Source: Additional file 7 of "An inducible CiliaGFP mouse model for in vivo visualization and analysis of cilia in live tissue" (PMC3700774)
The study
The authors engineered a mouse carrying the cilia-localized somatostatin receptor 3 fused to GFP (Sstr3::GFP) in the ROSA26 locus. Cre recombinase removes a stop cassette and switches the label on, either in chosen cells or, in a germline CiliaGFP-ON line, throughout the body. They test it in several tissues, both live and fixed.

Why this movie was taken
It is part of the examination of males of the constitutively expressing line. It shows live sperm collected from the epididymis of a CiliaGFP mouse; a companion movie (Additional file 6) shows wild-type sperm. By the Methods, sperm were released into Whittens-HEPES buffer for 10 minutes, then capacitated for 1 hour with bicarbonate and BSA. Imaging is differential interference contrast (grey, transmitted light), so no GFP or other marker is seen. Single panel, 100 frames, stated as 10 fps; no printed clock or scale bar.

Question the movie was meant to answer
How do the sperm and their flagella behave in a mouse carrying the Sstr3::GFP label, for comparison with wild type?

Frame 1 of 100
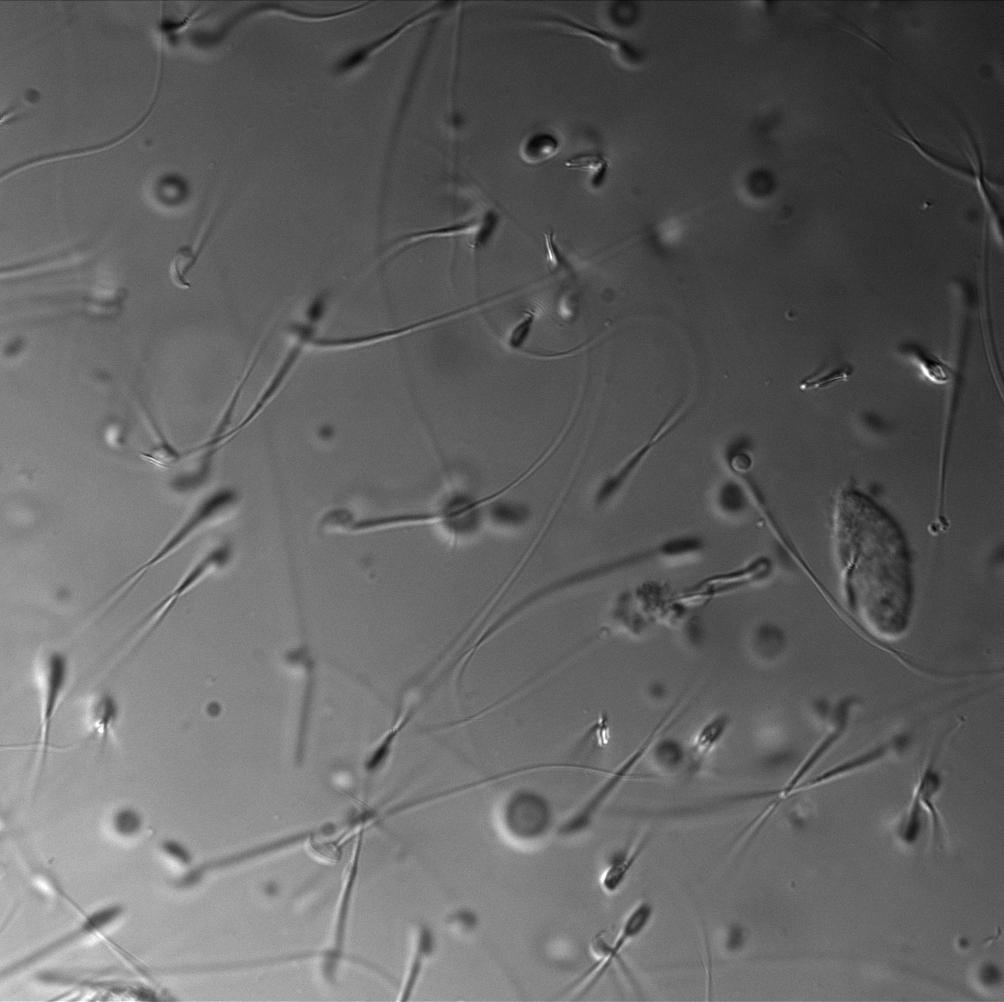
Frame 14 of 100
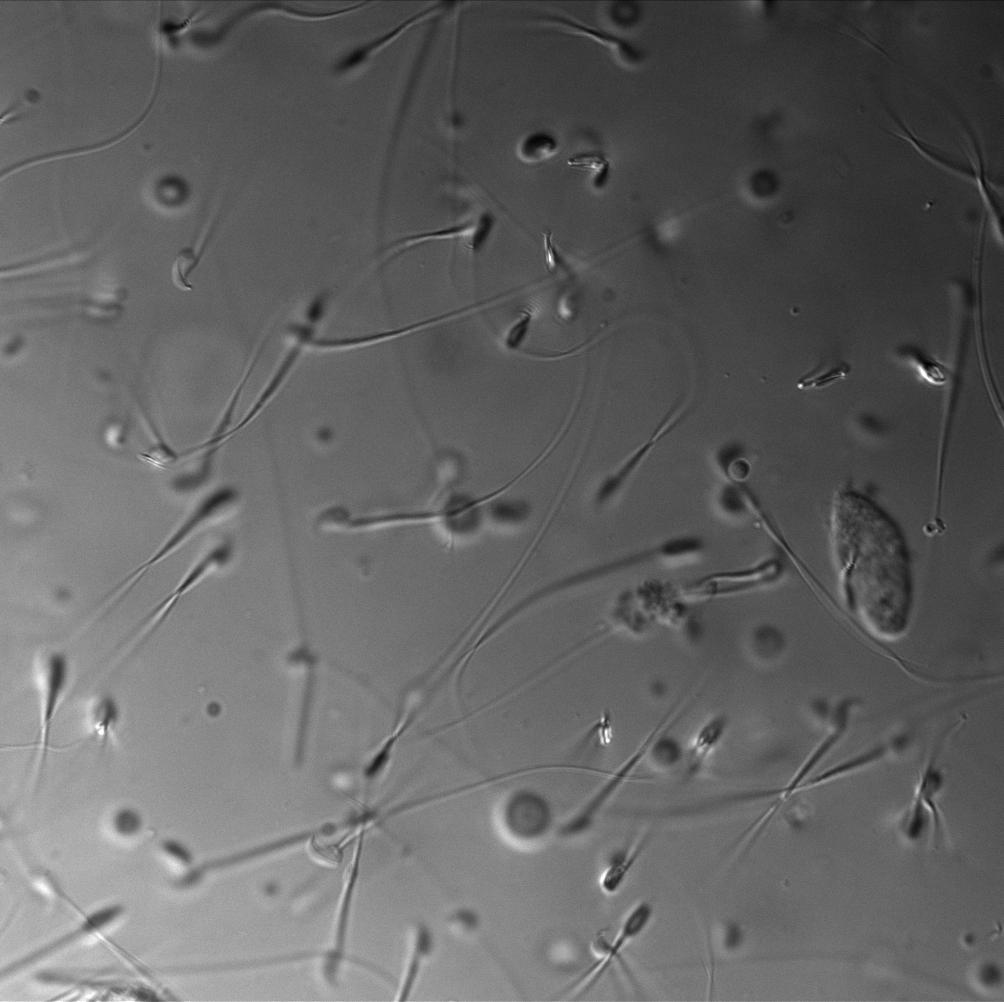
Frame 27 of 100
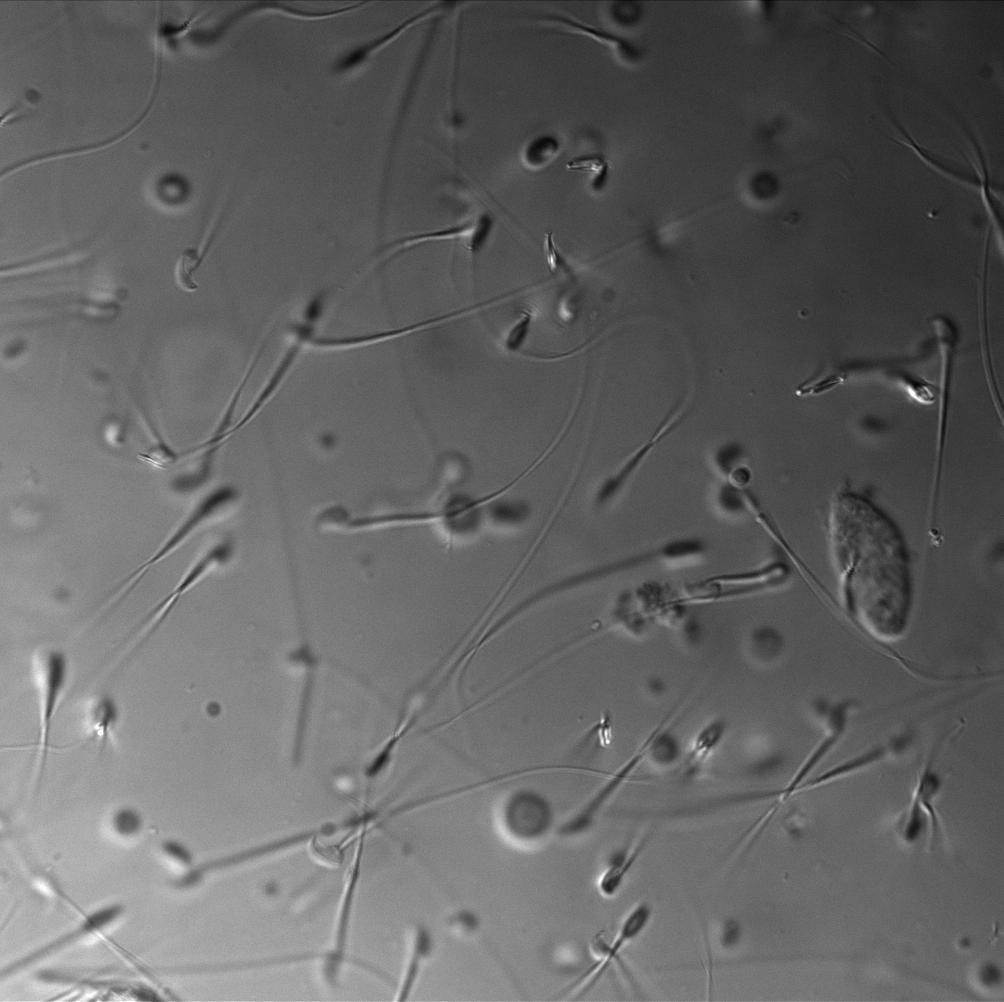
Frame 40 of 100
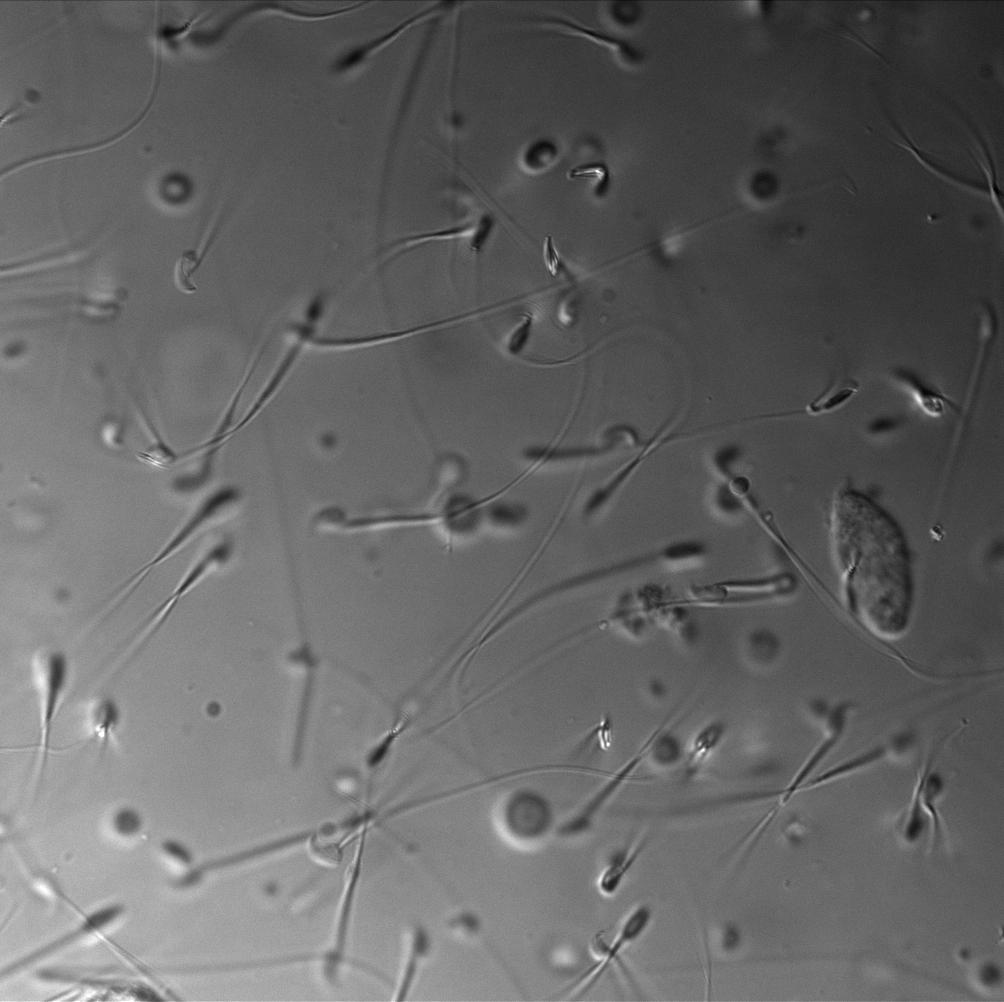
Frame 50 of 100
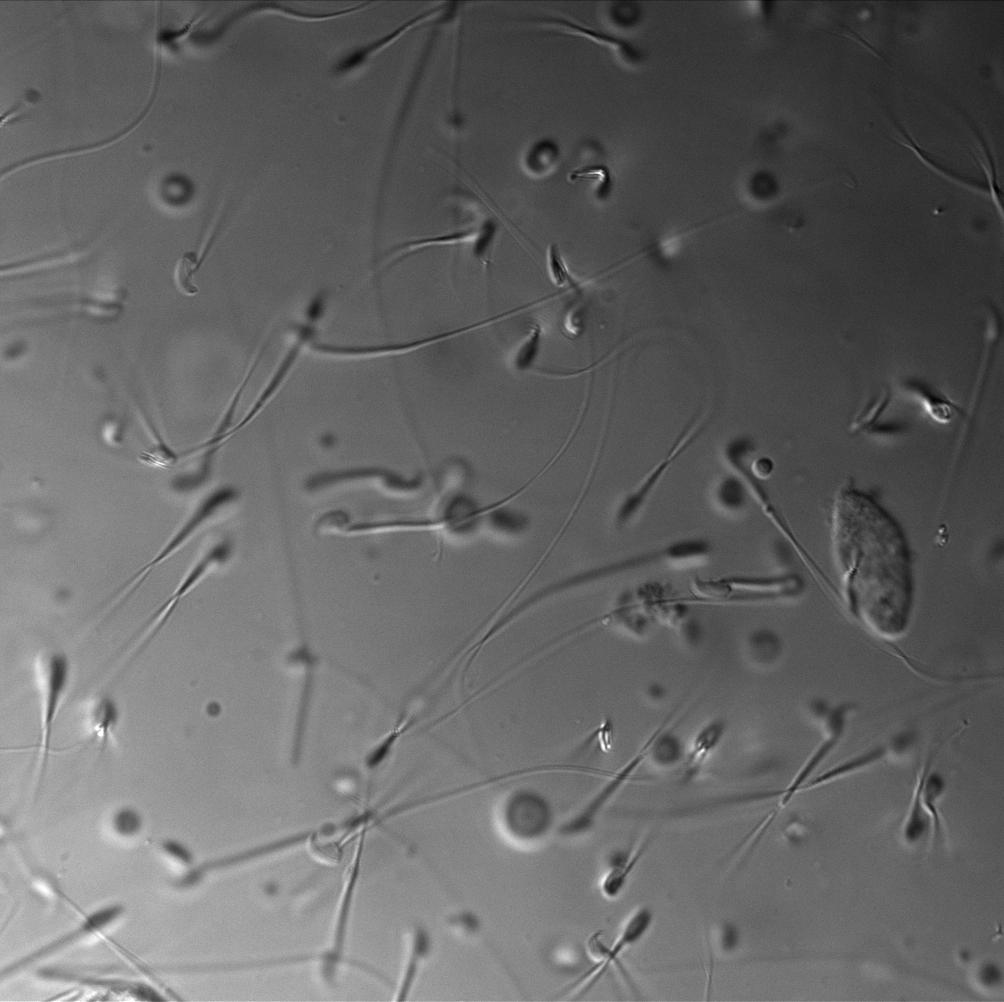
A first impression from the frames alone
The only two clearly self-moving sperm are both hairpin-folded, so the fold may mark living, membrane-intact cells. Seen: the two unambiguous movers both carry a hairpin with the head lying back beside the tail, while nearly all the visibly unfolded sperm are still. Established: live sperm with intact membranes swell and bend their tails under hypo-osmotic stress, whereas dead, leaky sperm do not (the basis of the hypo-osmotic swelling test). Hairpins also accompany a retained cytoplasmic droplet. Inference: folding may be a consequence of being alive in this medium, or of a droplet or volume-regulation defect, rather than a separate flagellar abnormality. That would explain why folding and motility coincide here. Two cells are too few to prove an association, and a link to Sstr3::GFP cannot be judged.

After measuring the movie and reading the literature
The few moving label-carrying sperm are folded double
In one movie of mouse sperm carrying a cilium label, both vigorously moving cells are folded back on themselves, a link the authors already report, but 7 of 12 moving normal sperm that could be classified were unfolded, so the fold is not simply a sign of being alive, and its cause is untested.

The tests that would decide the cause (viability dye, osmolality shift, detergent, GFP in the same moving cells) cannot be run on this movie. What follows is about shape and movement only.

The basic sighting holds for few cells. Both vigorous movers, a free swimmer and a cell beating beside a granular clump, are hairpins: 2 of 2. The beater is unmistakable; the swimmer is blurred, but a blunt rod leads and a head-like hook trails. The fold is flexible, 7 to 31 degrees in hand-marked frames, and swings with the beat.

Several measurements weaken the claim. A third, apparently unfolded cell rocks at about 1.2 Hz; it may be feebly alive or pushed, and would make it 2 of 3. One of 8 traceable still cells is probably a hairpin. With these numbers the link is not statistically secure (p about 0.07, or 0.15). The beater's midpiece also changes shape early on.

The wild-type movie is the available control, with one sperm protocol given in Methods. Of 12 moving wild-type cells I could classify in frames 1-2, 7 were unfolded, 2 V-bent and 3 hairpin, two of those only probable. This cuts both ways. Seven unfolded movers show that a living sperm need not fold in this medium. Five bent ones show that folding is not special to CiliaGFP. Overall motion is far greater in wild type (37.6% against 2.3% of pixel-frames), though the fields differ in density and contrast.

The medium is somewhat dilute relative to the epididymis by my arithmetic. The nearest opened mechanistic paper induced wild-type hairpins at 150 mOsm, and in a knockout found osmotic relief plus a disorganised annulus. A similar fault in live CiliaGFP sperm is possible and untested.

The authors already state that their few motile sperm 'frequently displayed a hairpin bend right at the end of the mid-piece', and suggest that a label-free tail beats beyond a labelled, still midpiece. Figure 7 shows one midpiece-only labelled cell, not folded in the panel, and no counts. Additional file 1 has no sperm.

Verdict: the observation is largely right for two cells and already in the paper. The plain viability reading is not supported, because most of a small wild-type count moves unfolded. A CiliaGFP-specific version remains open, would be a new case of a known kind, and nothing in it is established here.

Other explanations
(1) First reader: folding is what living, membrane-intact cells do in this medium.
FOR: my arithmetic from the recipe gives about 250-285 mOsm against up to about 410 in the epididymis (PMC6066314); wild-type sperm hairpin at 150 mOsm and Triton straightens them (PMC5095606); some wild-type movers here are folded too.
AGAINST: 7 of 12 classified wild-type movers are unfolded under the one sperm protocol in Methods. This is a different preparation, so it defeats 'alive means folded' in general, not a CiliaGFP-only version. The rocking unfolded cell and probable still hairpin are weaker points against. About 0.05.
(2) CiliaGFP-specific volume or junction fault in live cells. FOR: matches Slc22a14 knockout. AGAINST: no test here; wild-type bends need no such fault. About 0.25.
(3) Retained droplet. FOR: apex ring about 15 px in the beater, bead or loop at wild-type bends. AGAINST: ring may be a tight loop of flagellum; droplets also lie on unfolded wild-type tails. As sole cause about 0.15.
(4) Chance with two cells, for this movie alone about 0.25.
(5) Crossing cells or display artefact: rejected for the beater, unlikely for the swimmer.
These overlap and do not sum to one.

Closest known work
Nearest opened on mechanism: PMC5095606 (passages read; Slc22a14 knockout): hairpin at the midpiece/principal-piece border, reduced motility, infertility; wild-type sperm hairpin at 150 mOsm and Triton straightens them; knockouts only partly, with a disorganised annulus. Differs: other gene, and folding goes with reduced motility, not with the motile minority.
PMC3700774 (source, read in part): same observation, different proposed cause.
PMC6066314 (passages read; LRRC8A): failed volume control, angulated or coiled flagella, low motility.
PMC10875271 (passages read; Tmem225): V-shaped and hairpin tails increase along the epididymis, low motility.
PMC10453820 and PMC8997045: search openings only.
Left as new: nothing established. Only the untested suggestion that the same swelling or junction fault applies to Sstr3::GFP sperm.

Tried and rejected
My first draft said 'most' wild-type movers are unfolded without a count; the count is 7 of 12, a small majority, so I narrowed it. The wild-type count is by eye, unblinded, from two adjacent frames; moving means visibly changed between them. Clumped cells, an edge loop at (20,525) and a nearly still head at (100,455) were left out. Motion fractions (2.3% v 37.6% of pixel-frames) differ in density and contrast and are not a matched motility count. Head displacement as proof of self-movement was rejected: the swimmer pushes neighbours and the field drifts. Spots at (605,730) and (940,525) are mainly sub-1 Hz and not counted. Tracks of the beater's tail, of 'unfold 620,480' and partly of the knob lost their target; their rms values are not used.

